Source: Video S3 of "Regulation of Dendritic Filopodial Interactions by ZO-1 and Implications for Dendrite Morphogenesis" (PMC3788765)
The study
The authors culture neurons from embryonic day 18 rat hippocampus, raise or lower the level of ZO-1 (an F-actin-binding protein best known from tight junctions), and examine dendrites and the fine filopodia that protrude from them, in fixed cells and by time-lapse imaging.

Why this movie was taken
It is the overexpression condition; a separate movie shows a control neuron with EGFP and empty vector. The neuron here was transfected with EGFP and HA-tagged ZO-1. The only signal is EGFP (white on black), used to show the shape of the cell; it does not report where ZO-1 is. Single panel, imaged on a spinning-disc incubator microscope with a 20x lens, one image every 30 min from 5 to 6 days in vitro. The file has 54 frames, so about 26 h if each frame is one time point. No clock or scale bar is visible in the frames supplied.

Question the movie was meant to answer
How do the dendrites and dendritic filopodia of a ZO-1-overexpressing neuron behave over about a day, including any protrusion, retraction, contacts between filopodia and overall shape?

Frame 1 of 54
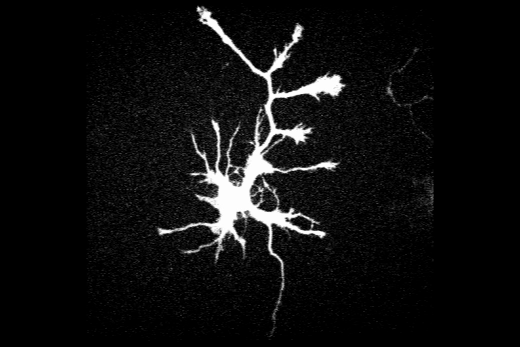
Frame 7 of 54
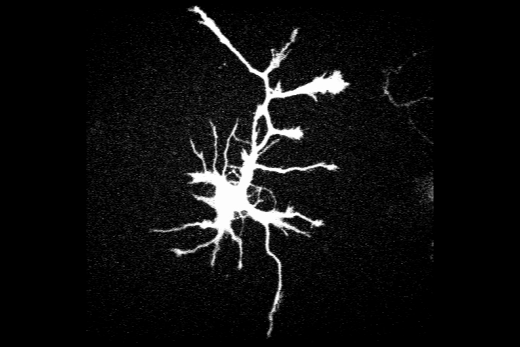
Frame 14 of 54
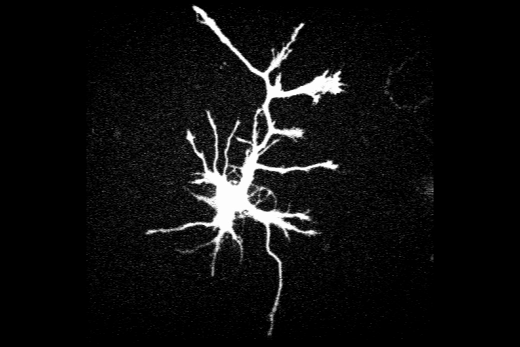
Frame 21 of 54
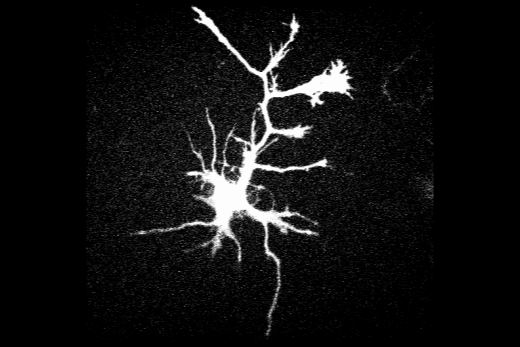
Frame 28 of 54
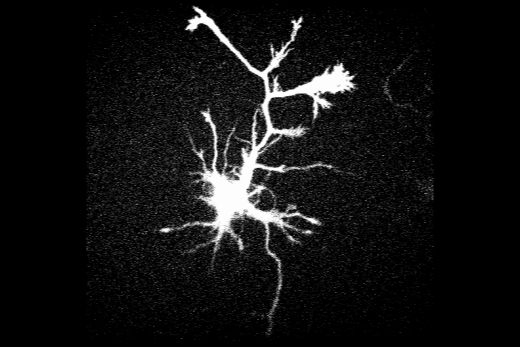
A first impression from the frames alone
The loops may be holes left in a perforated veil, not filopodia that met tip to tip. The notes read these loops as filopodial contacts. In frame 1 a broad swelling at the dendrite base covers the top of the ring, and by frame 2 it has gone and arcs and spokes stand in its place. In frame 50 the mesh floods and its openings become small and rounded. In frame 52 they are open again with more small loops, and in frame 54 the inner mesh fills once more. The growth cone also shows dark perforations (frames 5, 10, 54). One process could explain all of this: an actin-rich veil spreads, perforates, and leaves ribs fixed to the substrate that outline the next holes. Loops would then need no adhesion between filopodia, and ZO-1 might act on veil stability or rib retention. The veil origin is inference.

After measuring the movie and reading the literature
A neuron's fine mesh outlasts its swellings
In this one filmed neuron, the fine loops to the right of the main dendrite keep much the same layout for the whole movie while bulges of cytoplasm briefly cover parts of them, so most are not newly torn holes, although a few tiny late openings could still be holes in a sheet.

The first reader proposed that the loops beside this neuron are holes left in a perforated veil. The original mesh is already there in frame 1, so its own origin cannot be tested, and 30-min sampling could hide a brief sheet. What can be tested is whether the filmed floods make the mesh. They mostly do not.

The ring and spokes exist in frame 1 below the swelling. When the swelling goes, 1 of 55 off-mesh pixels it covered stays bright, though the ring's top edge changes shape. In frame 50 the openings lie in the usual compartments, and in frame 51 the old pattern is back. After 6 of 6 floods, chosen by eye, the ridge pattern correlates with the one before at 0.72-0.85, far above the null, but 2 of 6 fall below the ordinary two-frame value of 0.76. Newly flooded pixels mostly clear in 5 of 7 episodes; in frames 42 and 52 they do not.

The right mesh is durable: ribs drawn from frames 2-8 beat all shifted masks in 46 of 46 later frames. That is a pooled test in one neuron, not proof that every rib lasts.

One strut was followed as it formed. A process grows from the mesh in frames 24-27 and spans the measured gap by 27, is lost in haze in 28-32, when a flood also occurs, and bridges to the neighbouring neurite at 33. One case cannot show how most loops form.

The swellings look like growth-cone-like actin waves, which widen neurites and raise a volume marker. This is inferred: EGFP is not an actin marker, and waves were described at 1-2 days. Branches from lamellipodia tend to collapse while those from filopodia persist, which is consistent.

Part of the veil idea survives. Extra openings appear in 52-54, with pore counts of 16-23 against 3-18 before; small compartments are brighter than background. In S1, EGFP only, pores open in a bright soma flank, and the loop in the empty-vector neuron S2 is partly grey inside. Blur or vacuoles are alternatives.

Long-lived loops are seen by eye in 2 of 4 other movies, but automatic counts did not follow the S2 loop after frame 30.

Figure 3Bb of the source paper shows this neuron and reads its mesh as stabilised contacts, 13.7 h versus 2.9 h. I find persistence, but cannot show adhesion. Figures 1, 3 and 6 were viewed; the rest were not.

Verdict: flooding is real, a general veil origin is not supported, and what remains is a stable mesh with passing swellings.

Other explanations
The rivals overlap, so probabilities need not sum to one.
1) Perforated veil as the general origin of the loops, 0.10. For: grey small compartments, late extra openings, perforated-looking growth cone, S1 pores, grey-filled S2 loop. Against: mesh predates the observed floods, the pattern returns after 6/6, frame 1 footprint empties, frame 27 strut extends before the frame 30 flood. The filmed floods do not make the mesh; an earlier sheet before frame 1 is not excluded.
2) A sheet or swelling adds a few late subdivisions (frames 52-54) to the older mesh, 0.3, compatible with the best explanation. For: higher pore counts, 34/36 newly flooded pixels in f52 stay bright. Against: the old pattern is back in f51 before the extra loops appear in f52, so the f50 flood did not visibly make them.
3) Late rounded spots are EGFP-excluding organelles, vacuoles or ill health, 0.2. Not separable with one volume marker.
4) Haze, focus or saturation creates the floods, 0.1 overall; credible for f30, poor for f3, f50 and f54, which have sharp local edges.
5) Ribs follow unlabelled cells or substrate tracks, 0.15; untestable with EGFP.

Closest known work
Nearest: PMC3788765 (opened), same neuron and mesh, persistence attributed to stabilised filopodial contacts. New relative to it: only the frame-by-frame description that swellings cover and uncover an existing mesh, and that one strut extends before meeting a neurite. PMC5741660 (passages opened): growth-cone-like actin waves on hippocampal neurites, 2-3 per hour at 2-3 um/min; same look, but 1-2 DIV, actin-labelled, on neurites not a mesh. PMC4805541 (passages opened): waves widen the neurite and raise a volume marker, which fits EGFP brightening; DIV1, no mesh. PMC8714070 (passages opened): branches from lamellipodia tend to collapse, those from filopodia persist; concerns branches over 10 um in wild-type and Plppr3-/- mouse neurons. PMC6168249 (abstract only): moving actin blobs precede dendrite branches. My searches found no paper on dendritic loops made by veil perforation, within openly licensed titles and abstracts only.

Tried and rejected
Enclosed dark regions per frame were unstable because faint ribs fall below threshold: 0-6 in the main movie, 0 in S2 frames 31-54, up to 12 in S4, so they cannot compare conditions. Local-minimum pore counts were noisy; they missed the earliest S1 pores seen by eye, rose to 3-6 in sampled frames 97-115, and were highest (19-23) in main frames 52-53, which goes against a pure stable-mesh reading. The first ridge window included soma edge, so a soma-excluding mask was added. Matching figure panels to frames by correlation was impossible as the figure file was not on disk. Flood frames were picked by eye: the saturated fraction in f3, f30 and f42 (0.13-0.14) is no higher than in many unflooded frames, so it is not an independent flood detector. Comparison of loop origin between conditions was abandoned: one neuron per condition and different clipping.

